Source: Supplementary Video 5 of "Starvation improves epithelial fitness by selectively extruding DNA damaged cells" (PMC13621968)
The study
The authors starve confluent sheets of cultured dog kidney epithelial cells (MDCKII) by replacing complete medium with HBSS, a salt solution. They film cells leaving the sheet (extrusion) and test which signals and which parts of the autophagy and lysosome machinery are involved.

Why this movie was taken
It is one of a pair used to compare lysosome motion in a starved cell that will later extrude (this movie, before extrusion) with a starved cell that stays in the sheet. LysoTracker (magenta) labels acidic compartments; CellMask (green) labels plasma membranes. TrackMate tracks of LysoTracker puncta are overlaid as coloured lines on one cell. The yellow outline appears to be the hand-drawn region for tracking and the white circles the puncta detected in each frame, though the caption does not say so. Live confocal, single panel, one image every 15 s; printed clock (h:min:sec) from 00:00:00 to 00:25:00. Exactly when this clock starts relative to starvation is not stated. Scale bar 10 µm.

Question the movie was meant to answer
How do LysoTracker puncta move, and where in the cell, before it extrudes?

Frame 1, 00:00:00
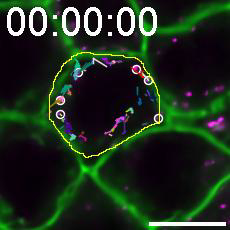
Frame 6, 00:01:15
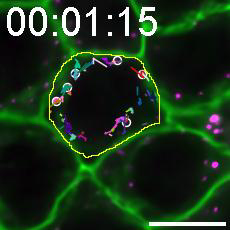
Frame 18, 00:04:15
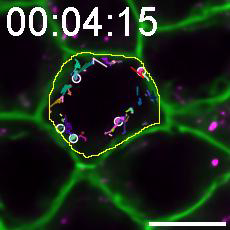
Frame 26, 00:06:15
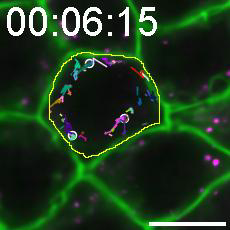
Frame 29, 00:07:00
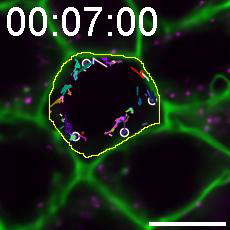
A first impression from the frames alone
Before extrusion, acidic organelles are confined to a peripheral rim but show no progressive march to the membrane. Seen: LysoTracker detections stay almost entirely within about 3 µm of the outline, and the centre stays empty for 25 min. Tracks are short, tangled and reverse direction. The notes measured a median distance from the outline of 1.3 µm in the first 5 min and 2.0 µm in the last 5 min. The notes also measured more steps above 0.5 µm here (about 17%) than in the retained companion cell (about 5%), whose puncta reach deeper. Established: starvation often gathers lysosomes near the nucleus in other cells, so a rim of mobile organelles is not the default expectation. Inference: the peripheral state may already exist before the movie starts, so it would be a standing property of the cell rather than a late transport event. A nucleus filling this plane would give the same rim.

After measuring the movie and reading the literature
Nucleus probably explains ring of acidic organelles
In one starved kidney cell filmed before it left the sheet, acidic organelles formed a ring and showed no detectable march to the cell edge, but the ring is probably just what a nucleus filling the focal plane leaves room for, since 3 of 3 measurable neighbouring cells had the same empty centre.

The decisive tests, a nuclear dye and planes above and below the nucleus, cannot be made from these files. What follows concerns one cell in one plane, and the cause of its ring is inferred.

A starved kidney cell about to leave its sheet shows acidic organelles in a ring beneath its border. The description holds: 96% of 350 detections lie within 3 µm of the outline around an empty centre, although this falls to 84% in frames 81-100. No march outward is visible. Of 27 linkable tracks, 14 end nearer the border and 10 farther. Their mean radial rate is indistinguishable from zero; an added outward drift of 0.2 µm/min is clearly recovered, but 0.05 µm/min is not. The apparent inward shift, from 1.3 to 2.2 µm, comes from one late cluster.

The ring is probably ordinary anatomy. A dark zone about 10 µm wide, presumably the nucleus, fills around half the outline. Organelles scattered evenly in what remains would lie within 3 µm of the border 96-100% of the time. The real ones sit nearer the dark zone than the outline in 74-80% of cases, against 47% expected. Three of three measurable neighbours also have empty centres larger than in any of 200 random placements.

Some results cut the other way. The dark zone's edge is uncertain: 21-48% of detections fall slightly inside it. Neighbours have fewer organelles near their membranes, 61-71% against 92%, though they are cut by the frame. In the retained cell, a dark zone of similar area contains most detections (76%, against 27% here). A different height or a real biological difference would both explain that.

The extra motility is not secure as a sign of extrusion. Steps above 0.5 µm are 11-18% here and 3-6% in the retained cell, but cells around the two differ the same way, 20-28% against 7-14%, under one detector. Neighbours in this movie reach 20-24%.

The paper reports more peripheral movement in 11 extruding than in 21 retained cells and captions this movie as movement to the plasma membrane. Its figures could not be opened, so the rose plot is unseen. One movie cannot refute a population claim, and vertical, earlier or de-acidified lysosome traffic is invisible here. Starvation gathers lysosomes near the nucleus in U2OS cells; in this plane, near the nucleus and near the border are almost the same place. The useful result is a caution: distance to the membrane needs a nuclear dye and matched height.

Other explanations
1. Extrusion-specific recruitment to the membrane, complete before filming (about 15%). For: the authors report more peripheral movement (n=11 extruding, 21 retained cells); movie 6 is central; neighbours are less concentrated near the membrane. Against: puncta lie nearer the dark zone than the outline, and neighbours share the empty centre. Neighbours might also extrude later.

2. High motility marks the cell that will extrude (about 15%). For: 11-18% of steps exceed 0.5 µm, against 3-6% in movie 6. Against: in the same movie 3 of 3 neighbours show 20-24%, tracked cell 11%, all at the 1 µm link limit, but the detectors differ. With one detector on the surroundings of both cells, the main field moves more (20-28% against 7-14%; time-shifted link control 62-86%). Field, plane or staining is a sufficient alternative.

3. Real inward movement (about 5%). For: the median rises and the rim loosens late. Against: one cluster accounts for the rise.

4. Slow outward drift below detection (about 15%). For: 14 tracks out, 10 in; 0.05 µm/min is not resolvable. Against: the pooled distance does not fall.

5. Detection loss, focus or the fixed outline hides movement (about 10%). For: mid-movie drop and field shift. Against: the neighbours' empty centres are free of overlay.

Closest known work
PMC13621968 (source; opened): same movie. Same: peripheral organelles before extrusion, more motion than in a retained cell. Differs: claims movement to the membrane. Left as new: a radial measurement over time in 1 cell, and a nuclear-geometry null that reproduces the rim.
PMC12849086 (opened): nearest other opened paper. Complete amino-acid starvation gathers lysosomes near the nucleus in U2OS cells within 5 h, described as well documented. Same: starvation and lysosome position. Differs: fixed LAMP2 images, no epithelial sheet, no extrusion. Left as new: only that in this plane perinuclear and peripheral zones nearly overlap.
PMC7078236 (abstract only): Rap1 confines lysosomes near the nucleus when amino acids are low.
PMC9452499 (search opening only): lysosomes move both ways on microtubules, as the reversing tracks do.
PMC12864862 (abstract only): perinuclear lysosomes are less mobile than peripheral ones.
Searches on extrusion and lysosomes and on MDCK lysosomes found no other direct match.

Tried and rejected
- Inward migration: one lower-right cluster accounts for the rise.
- Fast outward motion: not detected; 0.2 µm/min would have been. Slower motion not rejected.
- Whole-cell uniform null: replaced, because it counts the nucleus as free space.
- My earlier '79-88% closer to the nucleus' counted detections inside the dark zone; excluding them gives 74-80%, with a 46-47% null.
- My earlier statement that movie 6 shows no nucleus-like dark zone was by eye. A relative-darkness test finds a zone of similar area, holding most of its detections, so I no longer claim a nucleus is absent there.
- First drift control carried a rounding bias; redone with a zero-drift case.
- First movie 6 outline mask failed and was redone.
- Cell-specific motility: weakened.

